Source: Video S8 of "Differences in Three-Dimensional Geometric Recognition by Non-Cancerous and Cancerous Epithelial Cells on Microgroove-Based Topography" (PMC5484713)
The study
The authors seed non-cancerous and cancerous human cell lines on fibronectin-coated PDMS (silicone) surfaces carrying microgrooves, film them by time-lapse microscopy, and measure speed and persistence on flat areas and at the groove walls. Grooves made by the standard method are 100 µm wide and 40 µm high.

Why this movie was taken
It is one of a set comparing MCF-10A breast epithelial cells, genetically altered MCF-10A variants and breast tumour lines on the same topography. This one shows MDA-MB-231, a triple-negative human breast cancer line with high metastatic capability, with no drug treatment stated. Single panel, transmitted light, no fluorescent marker. 10x magnification, one image every 5 min for 650 min (130 frames stated; the file has 133), played at 20 frames/s. No clock, scale bar or labels are printed. A horizontal line crosses the lower part of the frame; the paper's stills mark groove wall boundaries with such lines, but this movie does not label it.

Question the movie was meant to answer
How do these cells move and what shapes do they take on the grooved surface, and what happens when cells meet?

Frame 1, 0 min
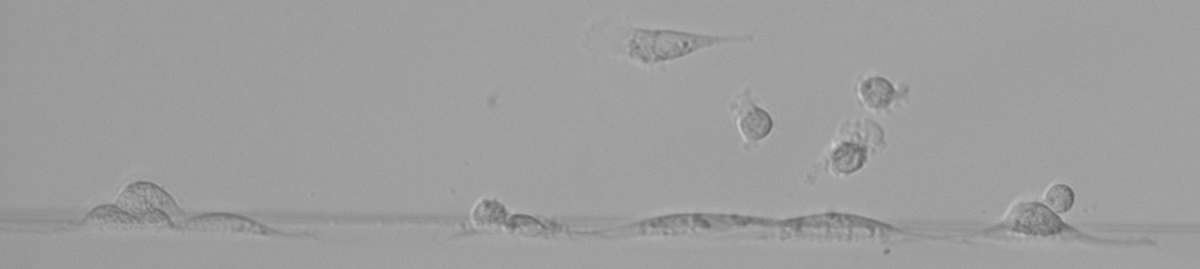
MDA-MB-231 cells are mesenchymal-like breast cancer cells that crawl individually. From other work, their integrins grip fibronectin, branched actin growth pushes a lamellipodium forward, and myosin II contraction pulls in the rear. They make little E-cadherin, so contacts between them are usually weak and short-lived. A groove wall adds a mechanical cue: adhesions and actin bundles that form along it can bias a cell to move lengthwise. The experiment asks whether the wall guides these cells, and whether cells that meet stop, reverse, pass or stick.

At the start, the population is in two states. Along the line, which is probably a groove wall seen edge-on, cells appear in profile, so a mound or dome shows how far a cell bulges from the wall, while its height up the wall is hidden and overlapping cells may simply sit at different heights. Several are already well spread and drawn out along it, with thin processes; two long spindles lie end to end, so contact is already occurring, and beside them a round cell sits against a low one. On the open surface, one cell is polarised, with a faint, broad lamella at one end and a tapered tail at the other. Three others have compact, rounded bodies with thin, ruffled protrusions to one side, suggesting incomplete spreading or weak adhesion, though rounding before division cannot be excluded. A single frame cannot show who is moving.

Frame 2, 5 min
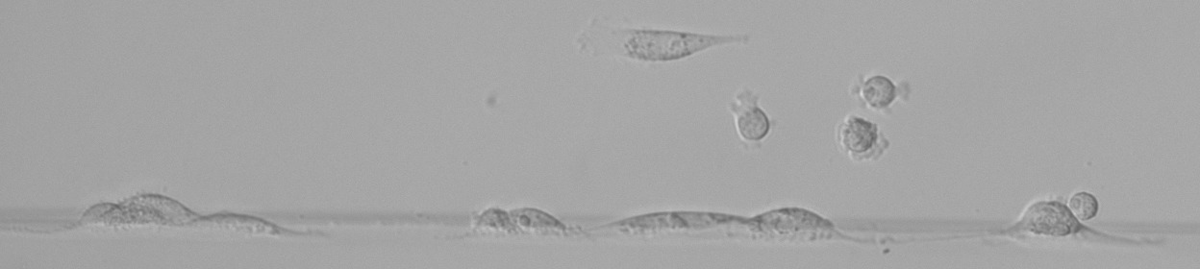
The wall-bound cells are already moving lengthwise, and fast for a 5-min interval. In the end-to-end pair, both spindles shift the same way along the line, still touching. The rear cell does so by pulling in its trailing end: it shortens, its body thickens, and a thin strand remains behind, probably a retraction fibre. Rear adhesions have probably let go under myosin II tension. Contact has not reversed either cell so far, though one step cannot show whether they are coordinated or merely following the same wall.

Elsewhere along the line, the domed cell in the far cluster and the round cell in the middle pair flatten against it, consistent with spreading adhesion.

On the open surface, the most ruffled compact cell moves into the space its earlier protrusion covered, toward its neighbour, and now ruffles mainly on another side. Its protrusions are therefore active but not stably polarised, making mitotic rounding less likely for this cell. The tapered cell extends its lamella slightly, with little body movement.

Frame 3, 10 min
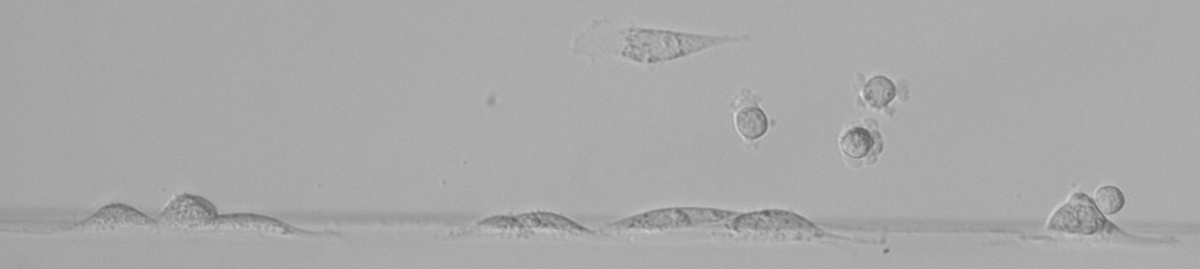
Along the wall, the cell carrying the round one completes a clear crawling step. Its trailing side withdraws and becomes steep while the thin process ahead stays in place, and the body bunches up and advances about one round-cell diameter. Rear release and myosin II contraction are the likely drivers. The round cell travels the same distance without spreading, so it is probably stuck to its neighbour and being carried.

In the far cluster, the middle cell pulls away from the cell behind, opening a gap, and rounds up against the one ahead. Its earlier flattening did not last, and that contact was weak enough to break within 5 min. The middle pair keeps flattening and extends forward.

The end-to-end pair no longer advances together: the front cell's body slips back against its partner, which argues against stable coordination.

On the open surface, the most ruffled compact cell stops approaching its neighbour and slips back only slightly, keeping most of the ground it gained, so its ruffling does not yet give steady travel. The tapered cell extends its lamella slightly, but its body barely follows.

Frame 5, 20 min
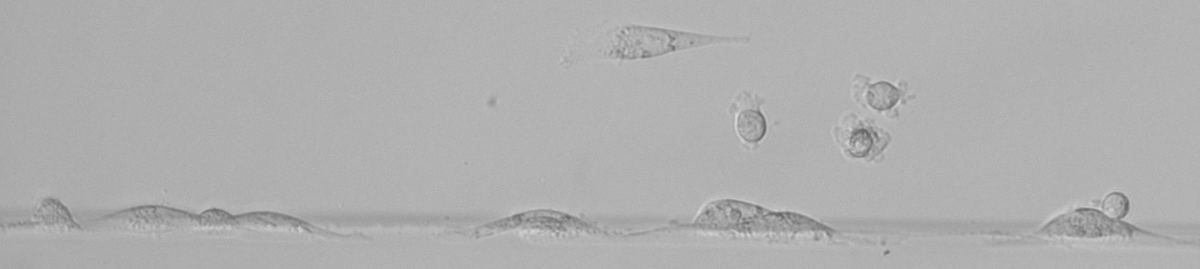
The wall-bound cells cycle quickly between spreading and contraction, moving in both directions. In the far cluster, the rear cell lets go on the cluster side and bunches toward its outward process, covering more than a cell diameter by 15 min, then slowing. Recoil of a tensed cell, driven by myosin II, probably explains that speed better than lamellipodial growth alone. The domed cell now respreads into the vacated space, and a small round body emerges beside it. The earlier dome may therefore have been two overlapping cells, not one rounding up.

The end-to-end pair shifts into overlap because the cell that had been leading reverses. Between 15 and 20 min it withdraws its long outer end, leaving a thin strand, and piles against its partner, whose far tip barely advances. The recoil therefore runs toward the neighbour rather than away from it, and contact does not separate them. The middle pair flattens until its two cells lie over each other as one low mound.

The carrier relaxes from steep to low and elongated, with the round cell still attached. On the open surface, the tapered cell's lamella and body creep forward while its tail stays anchored; the compact cells ruffle on several sides without much net movement.

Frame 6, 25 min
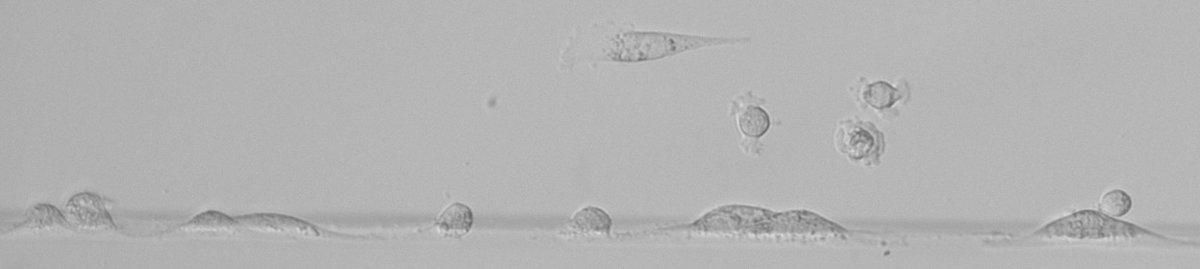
The middle pair on the wall breaks apart within one interval. At 20 min its two cells lay over each other as one long, low mound; now they are two rounded cells, two to three cell diameters apart, at or beyond the mound's opposite ends. Their contact had lasted through the previous frames, so separation came only after a delay. Contact-triggered repolarisation followed by myosin II-driven recoil toward each cell's outer adhesions would explain the speed, but release of stored tension without contact signalling would look similar. Division is unlikely, since two bodies were already tracked here.

In the far cluster, the respread cell detaches from the small body and bunches up beside the rear cell it left earlier, so it swaps partners. The small body flattens but stays with the front cell.

Not every contact breaks: the end-to-end pair, now overlapping, stays together and lengthens slightly, and the carrier keeps its round passenger. On the open surface, the tapered cell's lamella is fuller while its tail remains anchored; the compact cells mostly ruffle in place.

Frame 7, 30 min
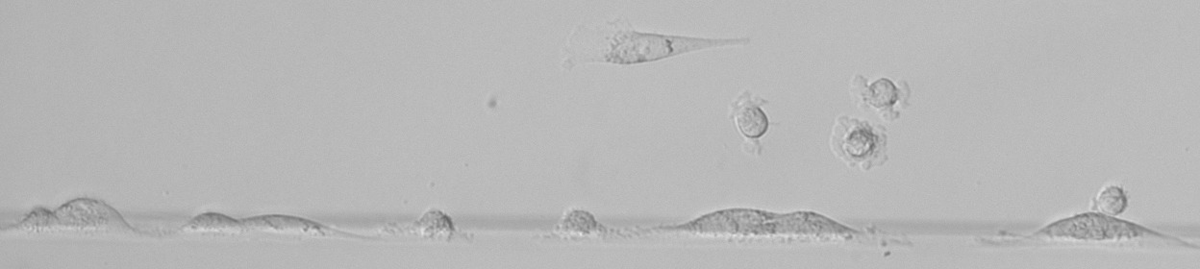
The two cells that broke apart are re-spreading rather than fleeing. Both are lower, with small irregular protrusions at the base on the inner and outer sides, so actin-driven protrusion and new adhesion are probably taking over from contraction. Both shift the same way along the wall, by up to about half a cell diameter: one continues away from its former partner, while the other steps back toward it. The gap hardly widens. The fast separation was therefore a brief burst, fitting release of stored tension better than lasting repulsion, though one interval cannot exclude a contact signal.

In the far cluster, the partner-swapping cell flattens from its bunched state and spreads back toward the cells it left, while still overlapping the rear cell. The end-to-end pair lengthens further without separating.

The round passenger puts out a small protrusion at its side, so it is active although unspread. On the open surface, the compact cells keep ruffling without net travel, and the tapered cell barely moves.

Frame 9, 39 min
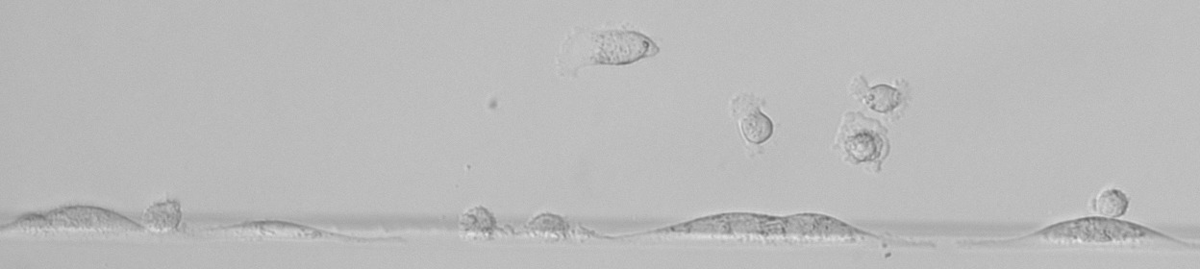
The separated pair on the wall is heading back together, so their earlier split left no lasting repulsion. Both cells push protrusions into the gap and move inward in each interval, the one that had been moving away having reversed. The gap roughly halves, and by 39 min their fine protrusions nearly meet. One cell re-rounds as it travels, so advance does not require a spread body.

In the far cluster, the small body leaves the front cell between 34 and 39 min and lands, rounded and rough-surfaced, beside the partner-swapping cell, whose process had already reached into that gap. Rear release and myosin II recoil probably drove this quick jump, but the process may have pulled it. The front cell is left alone, low and elongated.

On the open surface, the tapered cell's long-anchored tail detaches between 34 and 39 min and retracts by over two round-cell diameters. Its body moves toward the lamella while the front edge holds, confirming which end leads. The end-to-end pair lengthens without separating.

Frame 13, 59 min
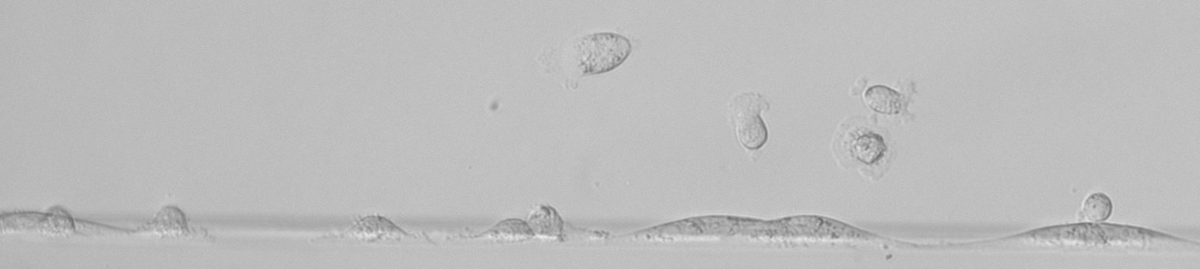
Reunion leaves the separated pair in contact: they touch by 44–49 min as low mounds, then one rounds up and slides against its partner by 54 min. Both then shift back the other way still touching, so contact again brings neither immediate reversal nor escape.

The lone front cell of the far cluster makes the biggest move. It lies low with a long process until 49 min, then its rear lets go and by 54 min it is rounded, about three round-cell diameters away, within the stretch its process had occupied. It has no neighbour touching it, so such jumps do not need contact; stored tension, probably from myosin II, and rear release suffice. It then slows and re-spreads.

In the far cluster, one overlapping cell rounds up, moves away from the rough-surfaced cell, and flattens over its partner; overlap makes its identity uncertain.

The tapered cell creeps lamella-first, its shortened tail flickering out and back. The compact cells ruffle in place, the end-to-end pair stays joined, and the passenger remains round.

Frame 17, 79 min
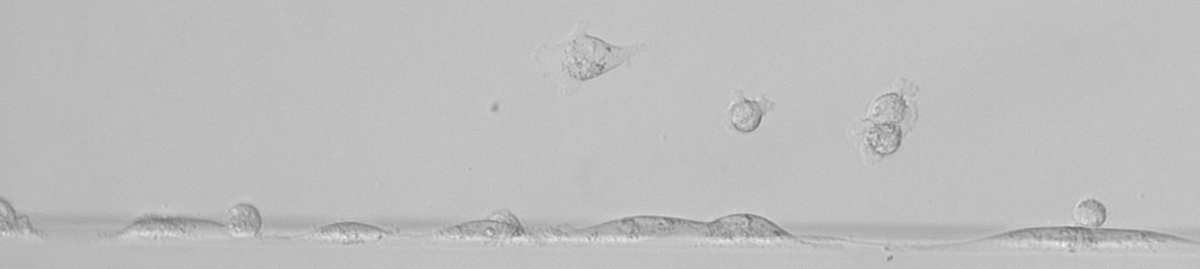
Stored tension is now released at the end-to-end pair, which had mainly been lengthening. One cell holds its long outer process until 69 min, then by 74 min pulls in its rear and bunches into a steep dome, leaving a thin strand before flattening slightly. The pair shifts away from the carrier still joined, so rear release need not break a contact. Myosin II contraction is the likely driver.

The reunited pair separates by 64 min into two low cells, spreads back into contact by 74 min and overlaps by 79 min, so separation is again temporary.

In the far cluster, a long cell probably recoils between 64 and 69 min into a large round body against the rough-surfaced cell. By 79 min one of these is low and elongated, the other round ahead of it; close contact makes their order uncertain.

On the open surface, the most ruffled compact cell loses much of its surrounding lamella and, after 69 min, moves into body contact with its neighbour. The tapered cell advances slowly, its tail drawn out again.

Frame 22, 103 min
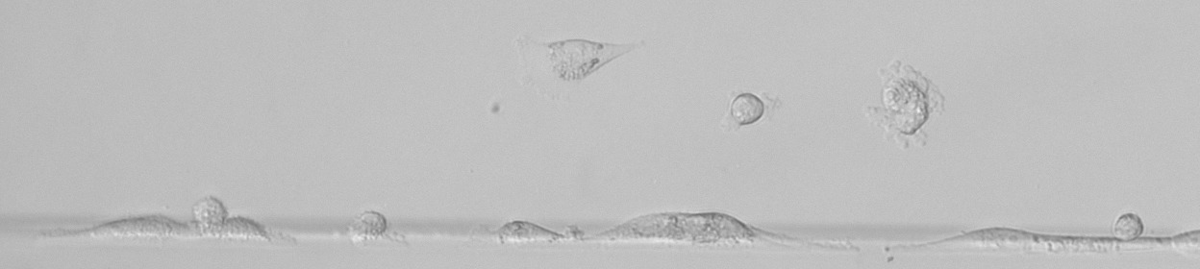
Contact on the open surface now becomes rotation: the two compact cells overlap and, followed by their granular and smooth textures, swing round each other by well over a quarter turn with little net travel. Their ruffling protrusions, on several sides, probably supply the traction while adhesion or overlap holds them together. Identity is less certain by 103 min.

On the wall, the reunited pair splits again between 79 and 84 min, one cell bunching up about three round-cell diameters away. It approaches the lone front cell, which recoils into the far cluster between 89 and 94 min and then flattens. The follower continues that way but reverses by 103 min. That recoil could be contact-triggered, but this cell jumped earlier without any contact.

The end-to-end pair's edge on the far-cluster side snaps in at 89–94 min, and its bodies then overlap more instead of separating. The passenger advances over a diameter while the carrier's near end extends oppositely, so simple carrying no longer explains its motion; a hidden second cell beneath is possible.

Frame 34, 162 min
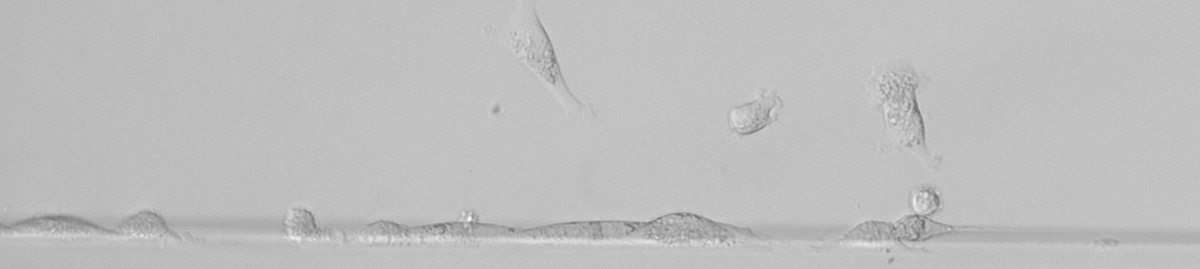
The carrier finally releases its own stored tension. It draws in its long outer end gradually from about 138 min, then quickly between 153 and 162 min, leaving a thin strand, and in that last step the passenger moves with it by about four round-cell diameters. Slow rear release followed by myosin II recoil probably drives this. Two bunched bodies now lie beneath the round cell, supporting the suspected hidden partner and making passive carrying plausible again.

In the far cluster, the follower rejoins by 133 min, but between 143 and 153 min the group breaks into spaced single cells, so gathering does not hold them. Identities are uncertain after this. The end-to-end pair domes transiently at 133 min, then re-spreads, still joined, toward the wall cell next to it.

On the open surface, the rotating pair turns until 133 min, then draws out into one elongated mass with ruffles at one end and a tail at the other; a shared polarity is possible. The tapered cell loses its tail by 133 min, turns its long axis steeply away from the wall and grows a new tail.

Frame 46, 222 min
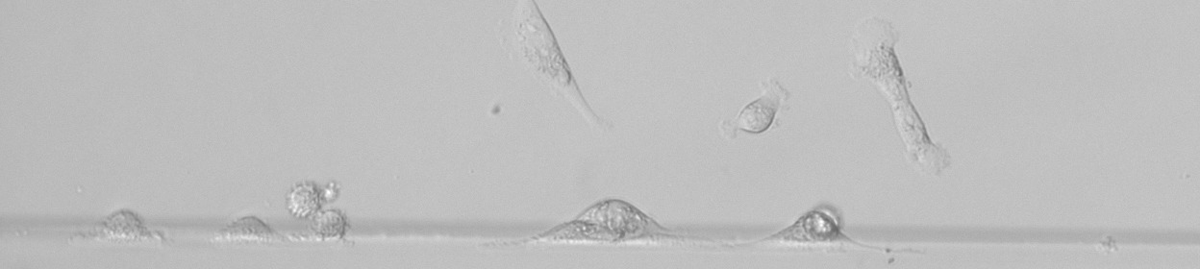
Two opposed ends now replace the single apparent front on the open-surface pair. Its former tail broadens into a ruffling lamella by 192 min, and by 222 min the joined mass is a dumbbell with a lamella at each end and a narrow middle. Each cell has probably repolarised away from the contact, which weakens the shared-polarity idea, though the contact still holds. The nearby compact cell also protrudes at two ends and goes nowhere.

On the wall, one member of the end-to-end pair pulls in by 172 min, bunching against its partner and opening a gap from the far cluster. It then re-spreads in overlap, and the two form a broad dome.

The passenger shifts from the carrier's free face to its outer flank, overlapping its edge by 192 min but still bulging beyond it, and lies wholly within its outline only at 222 min. Lying over or behind the carrier is the simplest reading; engulfment cannot be excluded in transmitted light.

In the far cluster, a rough-surfaced cell rounds up above its neighbour by 192 min and stays unspread, with a small body alongside by 222 min. Mitosis, blebbing or detachment remain possible; no cleavage is clear.

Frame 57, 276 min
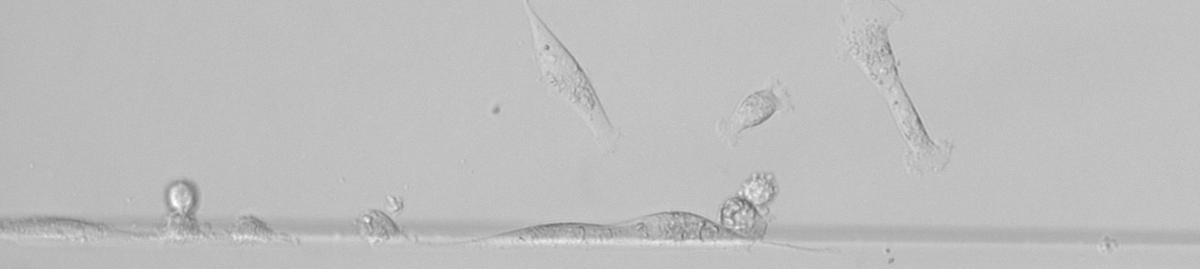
The passenger swings from one side of the carrier to the other, so its apparent sinking was probably overlap. Between 222 and 227 min the carrier bunches and recoils over two round-cell diameters, consistent with myosin II contraction, and the passenger shows on its inner side; at 232 min it lies within the carrier's outline and by 236 min it stands clear on the outer side as a separate, round cell. It stays attached and unspread, with a knobbly surface by 276 min; weak adhesion with blebbing is likely, though early death is possible. A second, coarse, sharp-rimmed body lies within the carrier's own outline.

The end-to-end pair's broad dome relaxes by 241 min into two long, low cells, one touching the carrier by 276 min. In the far cluster, the rough round cell shifts about four diameters between 231 and 241 min with the cell beneath it, then back and forth, still unspread. It was probably carried. With no cleavage since 192 min, mitosis is less likely.

On the open surface, the tapered cell reverses: its tail broadens into a blunt, faint front, its opposite end narrows, and its body moves toward the wall. No neighbour touches its visible part, so repolarisation probably needs no contact. The dumbbell keeps opposed lamellae and stays joined.

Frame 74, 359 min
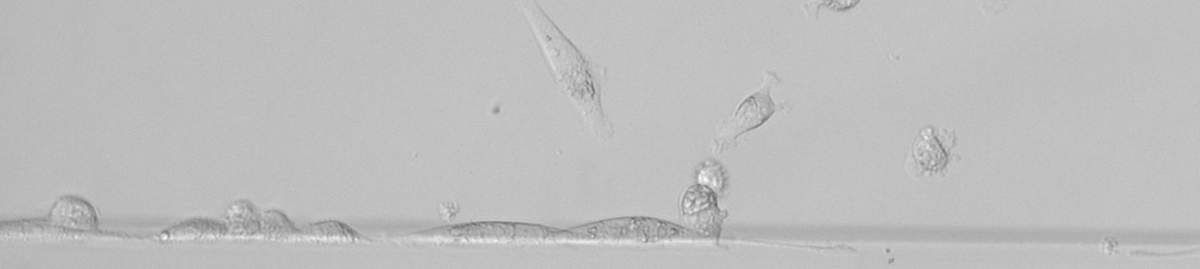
The joined pair on the open surface finally breaks apart. Its opposed lamellae draw the middle into a thin neck that holds to 354 min; by 359 min the neck is gone, with one cell rounded and ruffling at its own lamella and the other bunched at the edge of view. Opposing traction probably loaded the junction until it failed, and myosin II recoil then rounded the cells. Adhesion here was therefore long-lived but breakable.

On the wall, the carrier stretches away from the end-to-end pair, shifting about one and a half round-cell diameters by 345 min, then recoils nearly three back by 359 min with both round bodies. The knobbly body slips over or behind the dome, is barely visible around 315–320 min, and reappears beside it, so overlap can hide a whole cell here. The coarse, sharp-rimmed body sits within the carrier's outline throughout: overlap, cell-in-cell or a large vacuole all fit.

In the far cluster, the rough round cell shifts about four diameters at 315–330 min, and dispersed cells regather into overlap; identities are uncertain. The tapered cell's reversal stalls.

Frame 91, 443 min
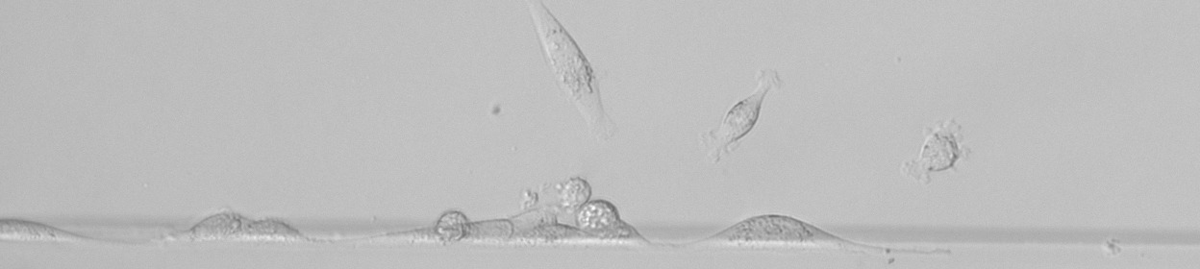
The wall cells now change sides and partners. Until 404 min the carrier leans outward and spreads away from the end-to-end pair. By 409 min the nearer member of that pair, joined to its partner since the start, has let go, recoiled and rounded into a large, finely granular body against the carrier's inner side; by 414 min that body overlaps the carrier on its outer side. It has therefore squeezed past, perhaps at a different height on the wall. By 419 min it stands clear and begins to re-spread alone, while the carrier has recoiled over two diameters the other way, consistent with myosin II-driven release. Meeting can end in passing and then separation, and a contact hours old can break in one interval.

Both round bodies travel with the carrier, still unspread. The coarse one now stands out as a sharp sphere near its upper edge, making overlap somewhat likelier than a large vacuole. The far cluster disperses and regroups, and a round cell joins the carrier's group.

On the open surface, the rounded survivor of the broken pair ruffles on several sides without much travel, and its former partner leaves view. The tapered and compact cells barely move.

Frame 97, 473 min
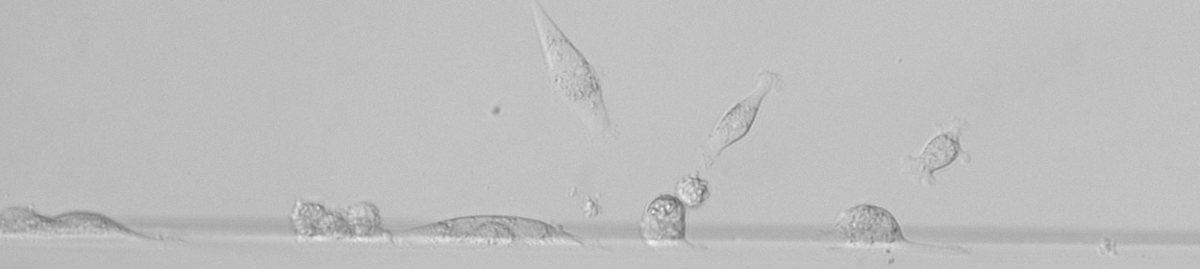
The carrier breaks from its group in one fast contraction. It keeps a thin process along the wall until 468 min, then by 473 min it lets go of the long, low neighbour, moves about one and a half round-cell diameters and stands as a tall dome, consistent with myosin II recoil. The coarse body loses its separate outline by 453 min and forms the dome's granular cap, so I favoured overlap too strongly: it may be the carrier's own vesicle-rich region, a vacuole cluster or an enclosed cell. The knobbly cell rolls over the carrier, blebbing and held by a small contact; a small rough fragment stays behind, so early death remains possible.

The lone wall cell recoils the same way at the same time. Fine processes between them could have coupled the moves, but coincidence is possible.

Other wall cells round up by 463 min and gather into a rough trio by 473 min, with identities uncertain. On the open surface, the survivor lengthens slightly and ruffles at opposite ends; the others hardly move.

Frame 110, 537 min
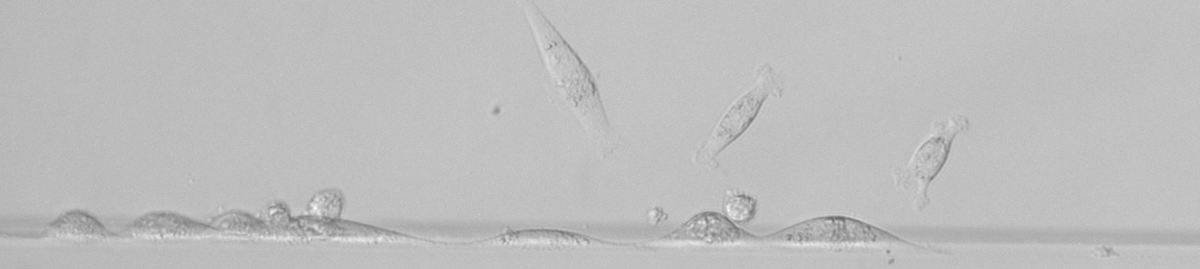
The carrier shifts from contraction to slow re-spreading. Its tall dome flattens into a low mound by 537 min, probably as new adhesions and actin protrusion take over, and its coarse granules spread through the cell body rather than staying in a capped sphere. That favours the carrier's own vesicles over an intact enclosed cell, although digested contents remain possible. It creeps toward the lone wall cell, which re-spreads and moves back toward it; their processes nearly meet by 537 min, so their earlier retreat left no lasting repulsion. The knobbly cell stays attached and unspread, still blebbing.

The long, low neighbour splits by 492 min: one body bunches up alone and then re-spreads, while another probably joins the rough trio. That trio reshuffles, one cell rearing up with a protruding tip at 492 min, then spreads into a row still carrying round bodies; identities are uncertain.

On the open surface, the survivor becomes a two-ended spindle by 517 min without much travel, its opposing fronts probably cancelling. The tapered cell's wall-facing end withdraws at 492 min, then re-extends.

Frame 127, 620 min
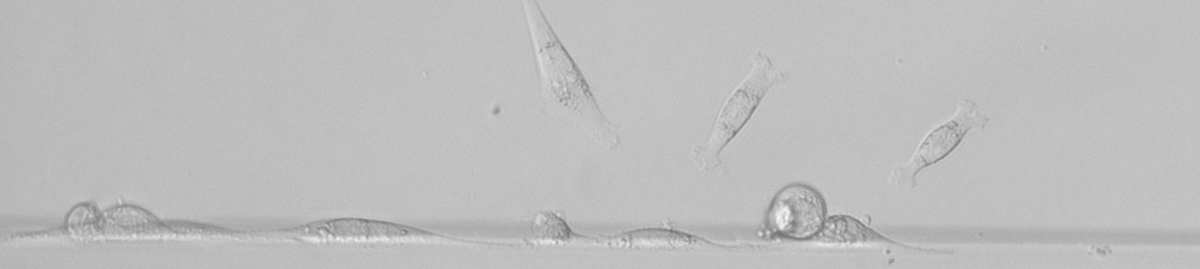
One wall cell stops crawling and rounds into a sphere. By 547 min two tall bodies replace the carrier and the lone wall cell, and they have probably changed sides again: the outer body has the carrier's coarse bright vesicles over a smooth base, while the inner one is about as large as the lone cell was when it rounded at 409 min. The inner body loses its spread base and is a smooth sphere by 571 min; it then keeps the same diameter, about 1.7 times the passenger's, to 620 min, with no cleavage. Rounding at a steady size fits mitosis, in which cells typically swell by only 10–30% in volume (PMC7423972), at least as well as loss of osmotic control in a dying cell. The bright granular mass off-centre may be the knobbly cell, no longer separate, lying over the sphere or engulfed by it. The neighbour keeps its outward process and flattens without leaving, so touching the rounded cell does not trigger escape.

Other wall cells keep cycling. The long, low cell bunches toward the sphere by 552 min and re-spreads; one from the regrouping row probably recoils over three round-cell diameters along its process at 606–620 min, rounding beside it.

On the open surface, the tapered cell withdraws its wall-facing end at 581 min and re-extends it, showing unstable adhesion there.

